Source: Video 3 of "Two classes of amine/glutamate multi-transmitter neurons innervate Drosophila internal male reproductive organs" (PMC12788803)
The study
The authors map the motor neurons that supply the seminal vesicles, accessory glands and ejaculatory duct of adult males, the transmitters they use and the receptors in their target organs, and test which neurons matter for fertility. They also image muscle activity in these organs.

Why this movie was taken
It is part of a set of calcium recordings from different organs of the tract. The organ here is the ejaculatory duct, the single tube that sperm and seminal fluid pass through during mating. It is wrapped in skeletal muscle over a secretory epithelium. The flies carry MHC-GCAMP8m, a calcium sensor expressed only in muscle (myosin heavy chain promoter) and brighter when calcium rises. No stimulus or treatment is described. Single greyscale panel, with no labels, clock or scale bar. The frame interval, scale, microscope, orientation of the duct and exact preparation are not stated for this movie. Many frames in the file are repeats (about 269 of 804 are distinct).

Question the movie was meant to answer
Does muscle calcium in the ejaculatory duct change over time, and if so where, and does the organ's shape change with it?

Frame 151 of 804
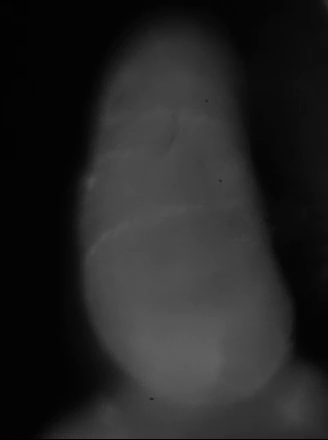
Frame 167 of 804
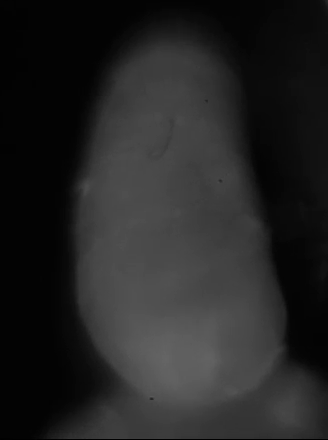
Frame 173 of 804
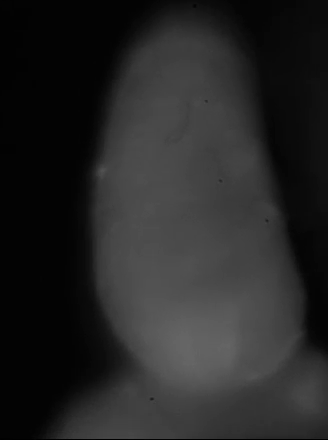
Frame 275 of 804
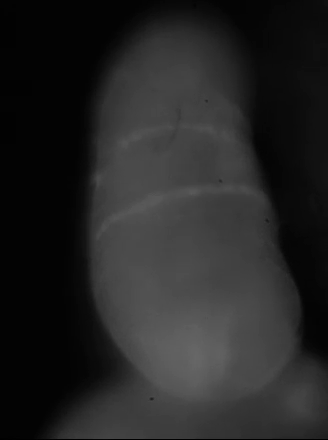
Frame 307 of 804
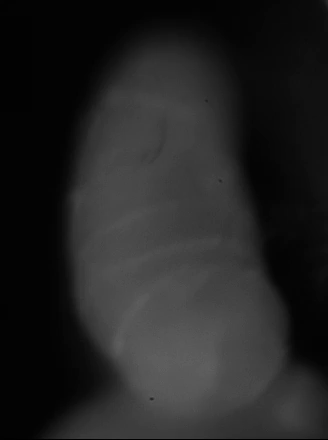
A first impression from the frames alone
Large whole-duct excursions recur at similar spacing, whatever the duct's own calcium state. Seen: the narrow end withdraws and the duct shifts toward the wall-spot side most strongly near frames 161-167, 307-321, 455-459, 613-619 and 780, about 145-170 file frames apart. Smaller shifts occur near 353 and 377-390. The large ones happen in a lull (161, 613), in strong recruitment (307, 455) and in recovery (780), so the visible coat does not obviously drive them. Inference: a neighbouring muscular organ or longitudinal muscle out of view may pull the duct with its own slow rhythm. The notes treated each shift separately, as drift or carrying. Mechanical stage movement or sparse sampling could mimic this.

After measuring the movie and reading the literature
Whole organ repeatedly shoved sideways, at irregular intervals
In one movie of a fly reproductive organ, the whole organ was carried sideways and back seven times by a tenth to a fifth of its width, at uneven intervals; what moved it was outside the picture and remains unknown.

The cause of these movements cannot be established from this file: no puller and no usable out-of-tissue reference are in view. What is established is the movement itself, seven times in one movie.

Over 269 distinct images, the wall spot, surface mark, side walls and tip shift together. The organ slides 18-34 px left and somewhat down, 10-19% of its width, and returns. It narrows by only about 3 px at mid-height, so it is carried rather than squeezed. The fold below moved the same way in 6 of 6 excursions tested.

The similar spacing does not survive. The first reader called 377-390 smaller, but the excursion at 379 exceeds those at 617 and 779, and another at 497 was missed. Intervals are 156, 66, 82, 36, 120 and 162 frames. A 77.5-frame beat with misses fails on all seven (p = 0.35); dropping one gives p = 0.02, which is post hoc.

Independence from the organ's own calcium is half right. Before the peak, band area was high in 3 of 7 and below median in 4 of 7. At the peak it was high in 4 of 7, and overall it correlates with displacement (r = 0.44). Cause, shared drive and registration error were not separated.

Remote tugging is my best guess, at about half. The fold moved less sideways than the wall in 10 of 11 frame pairs (median difference 5 px), unlike one rigid stage shift. In Video 6, six calcium waves along a sac were accompanied by movement of 2 of 5 other parts, the coil by 1.55 versus 0.67 px. Against this, the other three parts were not significant, those shifts are tiny, and Video 7 gave no reliable support: its bead and three other objects showed no wave-locked motion. The corner object that brightens at the excursions fits whole-field motion too. I leave stage or preparation motion at about 30%.

The paper does not report the excursions; it cites the movie only for peristaltic waves, and I found no live-imaging protocol. No figure legend lists calcium data; I opened Figures 1 and 4. Video 8 stayed unopened. Video 3 bands show no consistent travel, whereas Videos 7 and 9, captioned accessory gland, show waves down a duct. A permuted file or caption is possible but inferred.

Spontaneous contraction of these organs is known (source; Rhodnius), and passive carriage would be ordinary. The use is a caution: register the organ before measuring calcium. A wider field with a fixed bead would settle it.

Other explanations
1) Stage, dish, fluid or whole-preparation motion, about 30%. For: everything trackable moves roughly together, and the top-right corner brightens at the excursions. Against: unequal fold and wall motion (10 of 11 pairs in x). The Video 7 bead shows no duct-wave-locked motion (0.16 versus 0.17 px null, p = 0.6; 12 waves) but drifts about 1.3 px, with small steps near gland flashes around frames 210 and 595 (by eye, a check, untested); it is another recording. Untestable here: right-background and lower-right patches gave unusable tracking.
2) The organ's own band contractions, about 13%. For: r = 0.44, and 4 of 7 peaks at high band area. Against: 3 of 7 at ordinary band area; little narrowing. Direction of cause untested.
3) Hidden longitudinal muscle or attachment of the same organ, about 6%. No direct evidence; rotation fits change sign (-2.5 to +2.3 degrees).
4) Splice or sampling artefact, about 1%: distinct images are evenly spaced and each excursion spans several.

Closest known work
Nearest opened: PMC12788803 (source): spontaneous ED waves launched at the seminal-vesicle sphincter, random contractions elsewhere; same preparation type; does not mention whole-organ excursions. PMC12324174 (preprint, opened at keywords): same text. PMC10146185 (Rhodnius, opened at keywords): seminal vesicle, transparent gland and ejaculatory duct contract spontaneously in vitro at 4.9-5.8 per min; same kind of activity, different insect and method, no carriage of one organ by another in the passages read. Not opened: PMC6381147 (Bombyx), PMC7441091 and PMC7235380 (beetles), seen in search listings; Norville et al. 2010, known only as cited in the source. Left as new: only the measured count, size and uneven timing of 7 excursions in one movie. Their mechanism is not established.

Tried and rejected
Regular 145-170 frame spacing: rejected once every image was tracked. Grid near 77 frames: not significant on all 7 events. Rotation as proof against stage motion: fits disagree in sign. Lower-left tissue edge as fixed reference: nearly parallel to the motion. Lower-right and right-background patches: at search limits or poor matches. Focus change: surface-mark contrast unchanged (0.0065 versus 0.0064). Video 7 gland tip with duct waves (7.1 versus 5.3 px null, p < 0.0025): box overlaps the duct and a similar box had a minimum match of 0.35. Video 9: left organ correlates with waves (|r| to 0.42) but is dominated by initial settling; coil stays within about 2 px, r to 0.32; neither tested for significance. Video 4: coil under 1 px, r -0.51 with tube brightness, untested and open to bleaching.

